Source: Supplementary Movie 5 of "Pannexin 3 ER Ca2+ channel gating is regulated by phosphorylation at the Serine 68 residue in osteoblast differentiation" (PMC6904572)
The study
The authors ask how Panx3 channels are opened and closed, and whether phosphorylation plays a part, using C2C12 cells (a mouse line that can be driven towards osteoblasts).

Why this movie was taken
It is one of three live FRET movies testing Panx3 protein conformation. Cells were transiently co-transfected with CFP-Panx3 and Panx3-YFP (normal Panx3), treated with apyrase (20 U, an enzyme that breaks down ATP), then stimulated with ATP. The companion movies show normal Panx3 without apyrase and a mutant Panx3 without apyrase. Confocal, middle plane of the cells; excitation at 458 nm. Cyan is CFP (donor) emission; green is YFP (acceptor) emission, which can rise relative to cyan if FRET increases. The legend calls the images a CFP/YFP emission ratio, but how the colours were combined is not explained. Single panel, 8 frames. Filming is stated as 30 s after ATP; the frame interval, exact time of ATP addition and scale are not given.

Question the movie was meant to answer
With apyrase present, do the cyan and green signals change over time after ATP is added, and if so, where?

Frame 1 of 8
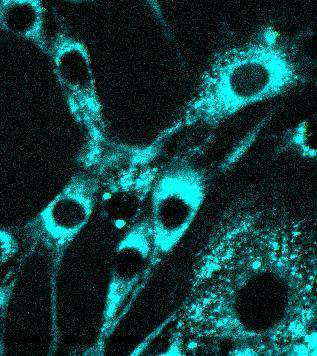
Panx3 is a four-pass membrane protein whose subunits assemble into channels. In other work on osteoblast-lineage cells, it releases ATP at the cell surface and leaks Ca²⁺ from the ER. Released ATP can act on purinergic receptors, and the resulting PI3K/Akt signalling is reported to promote opening of ER Panx3. These C2C12 cells carry CFP-Panx3 and Panx3-YFP, which can mix within one channel. If gating brings the tags closer or reorients them, donor energy should pass to YFP, raising acceptor emission relative to CFP. Apyrase tests whether ATP itself is needed, since it should hydrolyse much of the added nucleotide before or while receptors sense it.

At this moment the cells are in a donor-dominated state: CFP emission fills the cytoplasm, with only traces of YFP at a few cell margins and bright bodies. Tagged Panx3 is densest around the dark, excluded nuclei and becomes granular or mesh-like in the large spread cell, a pattern that fits ER and other internal membranes, probably including Golgi. No sharp plasma-membrane rim stands out, though a surface pool could be hidden. The low acceptor signal suggests little FRET, but it could also reflect low YFP expression, and saturated perinuclear CFP could mask small donor changes. Whether ATP is already present is unknown.

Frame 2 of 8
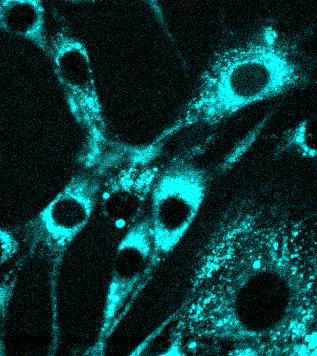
Panx3 shows no acceptor gain in this interval: the cells stay donor-dominated, and CFP-Panx3 keeps the same perinuclear and reticular distribution, only about 3% dimmer. If ATP is already present, this fits apyrase removing it before receptors can drive a detectable change in channel conformation. A response that has not yet begun, or one too small to see, would look the same.

The YFP traces at cell margins and on bright bodies have almost all gone. They lay mainly along the same side of separate cells, which suits movement between donor and acceptor readings better than a local FRET pool.

In the large spread cell, the Panx3-bearing clumps and the bright body beside the nucleus stay in place, with only fine changes among the smallest puncta that noise alone could largely explain. Panx3-bearing membranes are therefore almost stationary over this interval, and nothing moves toward the surface. Nuclei and cell outlines hold their shape, with no sign of contraction or swelling.

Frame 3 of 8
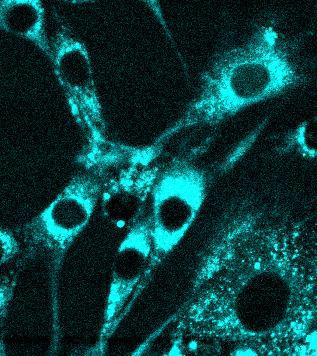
Panx3 still shows no acceptor gain: the cells remain donor-dominated from the perinuclear pools out to the thin processes. If ATP is present by now, this continues to fit apyrase limiting the signal, though the movie alone cannot rule out a response that is late or too small to see.

What changes is which Panx3-bearing membranes lie in focus. Where processes of neighbouring cells meet, CFP-Panx3 looks more sharply bounded and the granular patch beside the two bright bodies brightens by about a tenth, while the arm of the upper large cell smooths and loses about 15% and outlying thin processes fade by a similar amount. At the same time a faint haze rises evenly, even over nuclei and cell-free areas that should hold no Panx3. Donor gain in some cells, loss in others and light where there is no protein point to a shifted optical section rather than altered energy transfer. Handling of the dish, possibly as solution was added, is one guess; nothing marks it.

The large spread cell keeps its overall pattern of puncta, so I see no sign of channel trafficking to the plasma membrane.

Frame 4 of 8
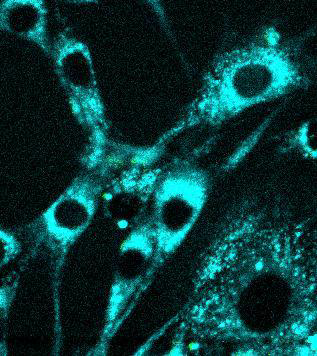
Panx3 shows no cell-wide change in conformation, but a little acceptor signal returns in a few places: where neighbouring processes meet, beside bright bodies, including one near the large spread cell, and along one margin of the lower elongated cell. At the contact CFP-Panx3 also thins by about 4%, so a small local FRET gain has to be considered. However, all the cells jump sideways together in this interval, and most of the YFP lies on their trailing side, where the same structures stood a moment earlier. Movement between donor and acceptor readings is therefore the likelier cause, and the contact must hold its YFP signal in later frames to count as a response. If ATP is present, apyrase limiting receptor activation still fits.

The focus change of the previous interval also reverses. The upper large cell and outlying processes regain brightness and granular, ER-like texture, the patch beside the two bright bodies loses its gain, and the haze over cell-free areas clears. That smoothing was therefore not membrane remodelling, and the thinning at the contact probably belongs to the same refocusing. Panx3 still forms no surface rim, and the nuclei stay intact.

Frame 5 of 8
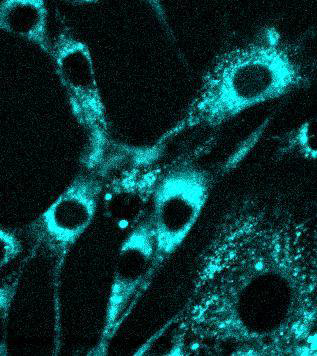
Panx3 does not hold the small acceptor signal of the previous interval: YFP disappears together from the contact between processes, the bright bodies and the margin of the lower elongated cell. The cells have stopped moving as a group, and separate compartments losing YFP in step argues for movement between donor and acceptor readings rather than a local change in channel shape. The contact has therefore failed the test I set for it, although a brief FRET pulse cannot be strictly excluded.

CFP-Panx3 dims by about 3% across the cells, and the contact dims with them. Ending a real FRET episode should restore the donor there, and it does not recover. A loss this widespread, with fine texture kept, is probably mild bleaching.

With no sustained acceptor gain in the perinuclear ER-like pool or near the cell edges, the result still fits apyrase removing ATP before receptor signalling can act on Panx3, provided ATP has been added. The large spread cell keeps most of its puncta in place, with small local changes, and Panx3 shows no net redistribution toward the surface.

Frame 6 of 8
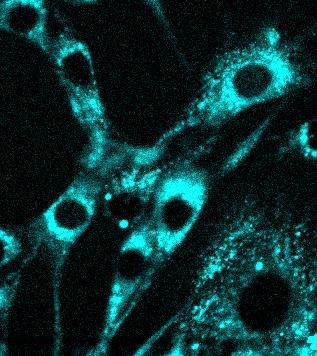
Panx3 again shows no acceptor gain, at the contact between processes, in the perinuclear ER-like pools or along the cell margins, so the YFP speckles seen two frames ago have not come back. CFP-Panx3 dims by another 3% or so, and the loss is general: perinuclear pools, processes, the contact and the large spread cell all share it, bringing the cells to about 13% below the first frame. Energy transfer would also dim the donor, but YFP should then rise in the same places, and it does not. Fine texture stays as crisp as before, so mild bleaching fits better than defocus.

In the cell with the two bright bodies, the granular Panx3 patch beside the nucleus changes texture slightly while both bodies stay put, probably because ER or Golgi membranes shift locally through the optical section. If ATP is present, the lack of any building response still fits apyrase limiting receptor activation, although a small response could go unseen.

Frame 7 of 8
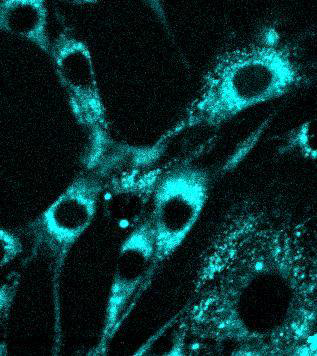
Panx3 stays in its donor-dominated state, with no acceptor signal building in the perinuclear ER-like pools, at the contact between processes or along the cell margins. Because the legend ties filming to 30 s after ATP, ATP has probably been added by this late stage. A slow, accumulating change in channel conformation therefore becomes less likely, though a small one could still go unseen. This fits apyrase breaking down ATP before receptors can signal to Panx3, but this movie alone cannot separate that from Panx3 simply not responding in these cells.

CFP-Panx3 loses about another 3%, at much the same pace as in the two intervals before and in most cells and processes alike. A steady, shared loss without acceptor gain suits bleaching better than a gating event, which should show as opposite changes in donor and acceptor. In the large spread cell, most puncta and the bright body beside the nucleus hold their places, so Panx3 still shows no net movement toward the surface.

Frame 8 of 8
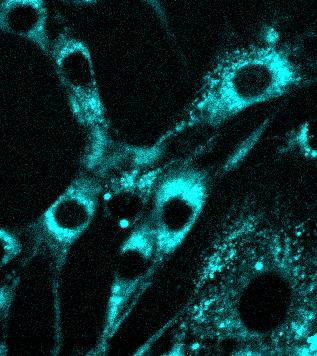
Panx3 ends the movie as it began, donor-dominated, with no acceptor gain in the perinuclear ER-like pools, at the contact between processes or along the cell margins. The only YFP in the eight frames was the one-sided traces of frame 1 and the one-sided speckling of frame 4, each almost gone one frame later, so nothing here shows a sustained shift in channel conformation. In the companion movie without apyrase, normal Panx3 does respond: YFP rises sharply throughout the cells by the third frame as CFP falls, then largely subsides. Against that, the flat result fits apyrase clearing the added ATP, and the ADP formed from it, before purinergic receptors could signal strongly to Panx3. Lower YFP expression or different display settings could still make a response harder to see here.

CFP-Panx3 dims by a final 3%, ending about a fifth below the first frame. The thinning beside the nucleus of the lower elongated cell and at its cap is mostly part of this general loss, probably bleaching, and the beading in the arm of the upper large cell is no stronger than one frame before. Panx3 has still not moved toward the surface.

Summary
In other work on osteoblast-lineage cells, ATP acting on purinergic receptors is reported to signal through PI3K/Akt and help open ER Panx3, which leaks Ca²⁺. Here, tagged Panx3 subunits that share a channel should raise YFP relative to CFP if gating brings the tags closer or reorients them, while apyrase should degrade the added ATP first.

Panx3 stayed donor-dominated from frame 1 to frame 8. It filled perinuclear, ER-like membranes and thin processes, and formed no clear surface rim. Faint YFP traces in frame 1 had almost gone by frame 2, and speckles in frame 4 vanished by frame 5. Each set lay mainly along one side of separate structures, and in frame 4 on the trailing side of cells that had just jumped together, so neither was a sustained response. In frame 3 some membranes sharpened while others blurred and a haze rose over the whole field; frame 4 largely reversed this, which points to a passing focus change. CFP-Panx3 dimmed by about 3% per frame over most intervals, ending about a fifth below frame 1, without YFP gain. Bleaching is the likeliest cause. Real times are unknown beyond the stated 30 s of filming after ATP.

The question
With apyrase present, the cells show no sustained rise in YFP relative to CFP anywhere: not in perinuclear pools, processes, contacts or margins. Frames 2, 3 and 5 to 8 show this steady state; the YFP traces of frames 1 and 4 do not outlast the next frame. CFP does change: it falls gradually nearly everywhere, a pattern that does not suggest energy transfer.

The companion movies give the comparison. Normal Panx3 without apyrase turns strongly acceptor-rich throughout its cells by frame 3 while CFP falls to about a third, then largely returns toward its start over the next six or seven frames. The Ser68Ala mutant without apyrase stays donor-dominated and dims by about a fifth, so gradual dimming also occurs without apyrase and without a response. The apyrase result therefore fits a need for intact ATP. It remains one field of cells: YFP expression is unverified, display settings may differ between movies, the moment of ATP addition is unmarked, and a small response could be missed, particularly in the roughly 5% of cell area saturated at the start.

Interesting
Neighbouring cells organise Panx3 differently. Several hold it in dense perinuclear pools, while the large spread cell disperses it as puncta and mesh. This could reflect expression level, differentiation state or simply a flatter cell. I am sure of the difference, not its cause. ER, Golgi and endosome markers, with expression measured per cell, would test it.

A few compact bright bodies persist beside nuclei, and most of the larger puncta around them also keep their places, changing only slowly. The bodies could be aggregates of overexpressed protein, or lysosomes holding tagged Panx3. Their persistence is clear; their identity is a guess. Lysosomal and aggresome markers, photobleaching recovery and antibody staining of endogenous Panx3 would distinguish these.

Panx3 extends into thin processes and is present where neighbouring cells appear to meet. Panx3 has been reported to form gap junctions in osteoblasts, but a review of bone pannexins considers intercellular pannexin channels unlikely (PMC4896274), and overlapping cytoplasm could look identical. My confidence in a junction is low. Membrane staining, super-resolution imaging and dye transfer with Panx3 knockdown would test it.

